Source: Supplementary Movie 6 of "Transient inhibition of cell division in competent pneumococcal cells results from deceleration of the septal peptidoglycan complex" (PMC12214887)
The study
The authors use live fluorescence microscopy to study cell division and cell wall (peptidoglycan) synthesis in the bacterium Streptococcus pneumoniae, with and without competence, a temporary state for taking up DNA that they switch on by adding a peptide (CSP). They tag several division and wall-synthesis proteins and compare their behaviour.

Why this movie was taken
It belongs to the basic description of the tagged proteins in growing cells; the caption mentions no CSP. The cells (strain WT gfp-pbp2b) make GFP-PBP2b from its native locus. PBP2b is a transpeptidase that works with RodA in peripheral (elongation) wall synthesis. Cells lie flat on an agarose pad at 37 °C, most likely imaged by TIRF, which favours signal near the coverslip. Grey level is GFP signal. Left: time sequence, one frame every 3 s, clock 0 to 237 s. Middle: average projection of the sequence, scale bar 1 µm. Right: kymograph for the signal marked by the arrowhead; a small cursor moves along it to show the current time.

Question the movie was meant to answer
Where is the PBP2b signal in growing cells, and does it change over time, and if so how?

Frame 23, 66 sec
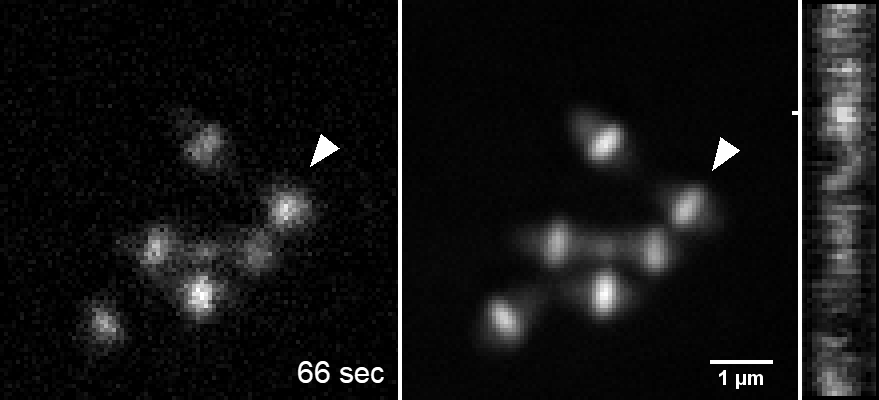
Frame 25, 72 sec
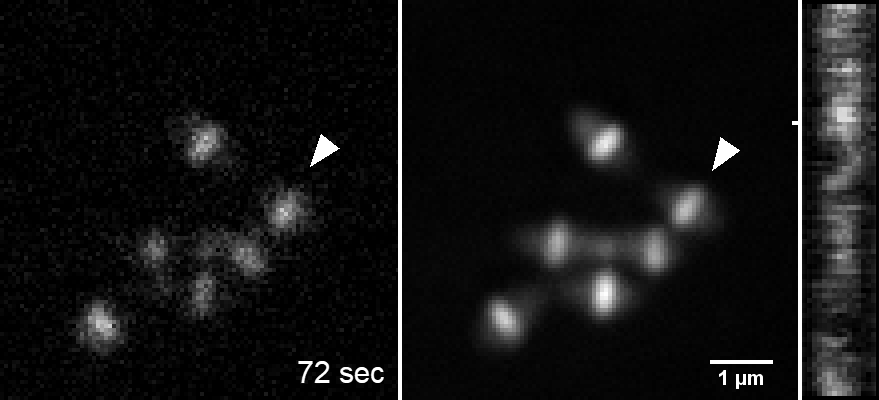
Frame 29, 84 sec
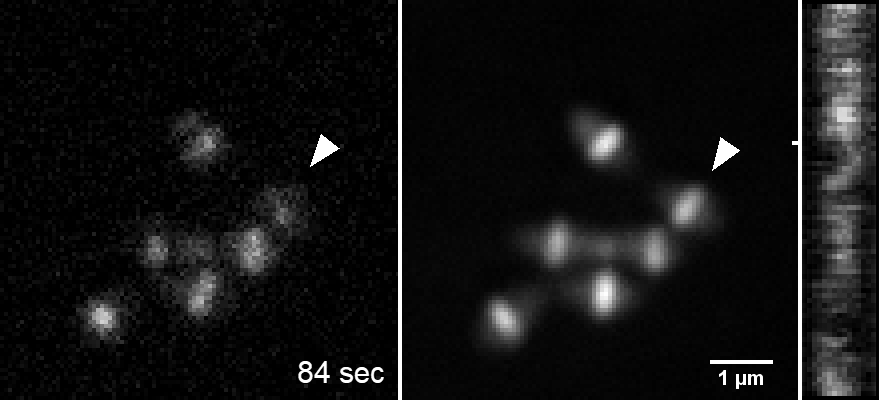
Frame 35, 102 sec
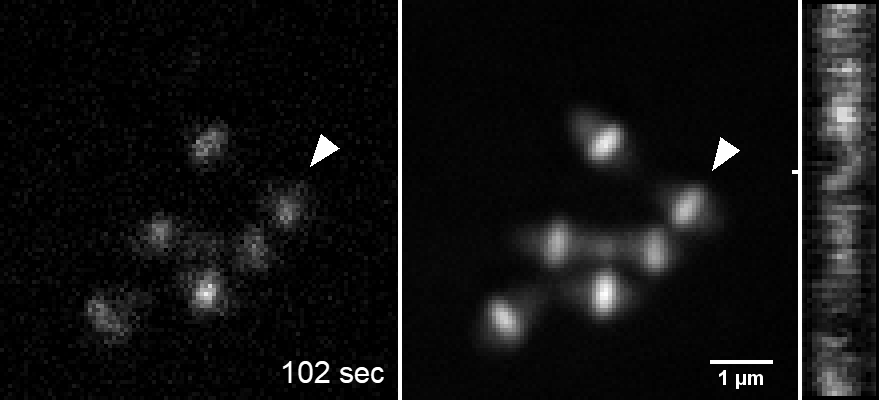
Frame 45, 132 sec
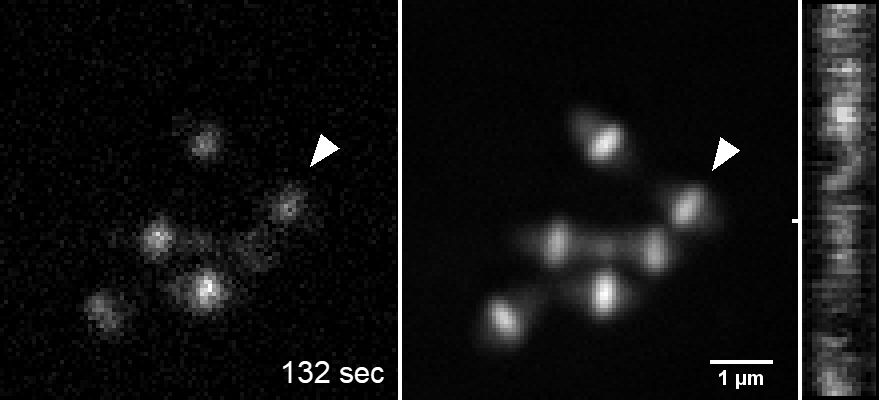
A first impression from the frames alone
A compact PBP2b focus runs from one end of the band to the other in about 18 s. Seen: a small focus starts at the end facing the right daughter (frame 32), passes the centre (frames 34-35) and reaches the arrowhead end by frames 37-38, about 0.3 µm at roughly 15-20 nm/s, matching a slanting kymograph line. Known: synthesis-driven PBP2x moves around the ring at similar speed in other work. Inference: some PBP2b travels with active wall-building complexes, probably with RodA. It appears only after the zone dims, so moving complexes may often be hidden under unengaged PBP2b.

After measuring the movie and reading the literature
Moving PBP2b spot, already marked by the authors
In one growth zone of one pneumococcus cluster, a spot of a wall-building enzyme really does slide about 0.2-0.3 micrometres in about 18 seconds, but the authors already report such motion and draw what appears to be this very track in a supplementary figure.

The question is whether PBP2b, the cross-linking enzyme of pneumococcal elongation, travels around the mid-cell ring. What cannot be tested comes first: no movie blocks wall synthesis or shows RodA beside PBP2b, so cause is inferred. The test for repetition came out no better than chance.

What is seen is one event, in one of six PBP2b zones. A compact focus starts at the end facing the right daughter (frame 32), crosses the centre and reaches the arrowhead end by frames 37-39. It covers 284 nm at 17.0 +/- 1.0 nm/s, r2 0.98. About 55 nm of this is shared by the rest of the field, leaving roughly 230 nm and 14 nm/s (a check and my projection). Its width stays near 155 nm, whereas one spot fading while another appears would about double it; a sliding profile fits the middle frames better. It is a translation, though it nearly doubles in brightness.

Photon noise on a static band never produced such a run. Random wandering is the serious rival: it predicts 2.0 loose runs in this movie, and two were seen; it predicts 0.17 as clean as this one, and one was seen, with that threshold chosen afterwards. In the RodA, PBP2x, FtsZ and FtsW movies, loose runs (1, 3, 1, 0) do not exceed chance overall and no strict run appears. My detector recovers only 23 of 144 artificial runs, so this does not argue against the authors' much larger counts.

The idea that runs are hidden in bright zones has some support as a detection effect: artificial runs were found in 18 of 48 dim windows and 1 of 48 bright ones. Whether real runs are hidden, and by unengaged PBP2b, is untested. The claim that runs appear only after dimming is not established; the authors draw an opposite arm through the bright phase.

The decisive point is that the finding is printed. The caption calls PBP2b movement bidirectional and processive; the text links moving RodA and PBP2b to synthesis; Fig. 3b gives 20.9 +/- 6.9 nm/s from 365 tracks. Supplementary Fig. 8 shows this cluster and kymograph with a line at about 91-110 s, which matches this run. Supplementary Figs. 3 and 6 show position only. A reviewer asked for PBP2b with methicillin; I saw no such data.

Conclusion: the observation is real and well described, the motion is probably directed, its cause is untested in this movie, and the authors already report it.

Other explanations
1. Confined or correlated wander of a dominant cluster: about 0.18. For: loose runs match the AR1 expectation in this movie and do not exceed it overall in the others. Against: 0.17 strict runs expected per movie, 0.05 for this zone.
2. Cross-fade between two fixed foci: about 0.02. Against: width and mixture fits in frames 34-36. For: one end dims while the other brightens.
3. Drift or cell rotation as the whole cause: about 0.04. It supplies about 55 of some 284 nm; a small rotation of this one cell cannot be excluded.
4. Photon or camera noise on a static band: <0.01.
5. Transport by FtsZ treadmilling rather than synthesis (a cause, not a rival to the motion): low. FtsZ is faster in the paper, about 31 nm/s; not tested here.

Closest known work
PMC12214887 (source, opened): nearest. Same protein, strain, movie and apparently the same track; processive motion, speed and link to synthesis stated. Left as new: only the measured loss of run visibility as the zone gets brighter, which is a detection effect. Its ref. 53, cited for the same PBP2b motion, was not found by search and not read.
PMC6386697 (opened, passages): PBP2x and FtsW dynamics in S. pneumoniae; PBP2b appears there by localisation in the passages read.
PMC10994842 (not opened, abstract only): B. subtilis PBP2B moves processively driven by synthesis; a divisome enzyme in another organism.
PMC7468405 (not opened, abstract only): RodA and PbpH move with MreB in B. subtilis.

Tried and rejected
Rejected as whole causes: photon noise, cross-fade, global drift (but it contributes), repeated frames. Withdrawn from my first submission: repetition in 3 of 4 movies (no excess over AR1), and the description of the other zones as nearly still. Not recovered: the authors' later arm at about 199-222 s (fits in a check have r2 0.17-0.36) and any run in FtsW, where the authors report motion. The detector finds 23 of 144 injected runs, so its zeros mean little. The phase-randomised null gives 0.11 strict runs and 1.5 loose per movie.

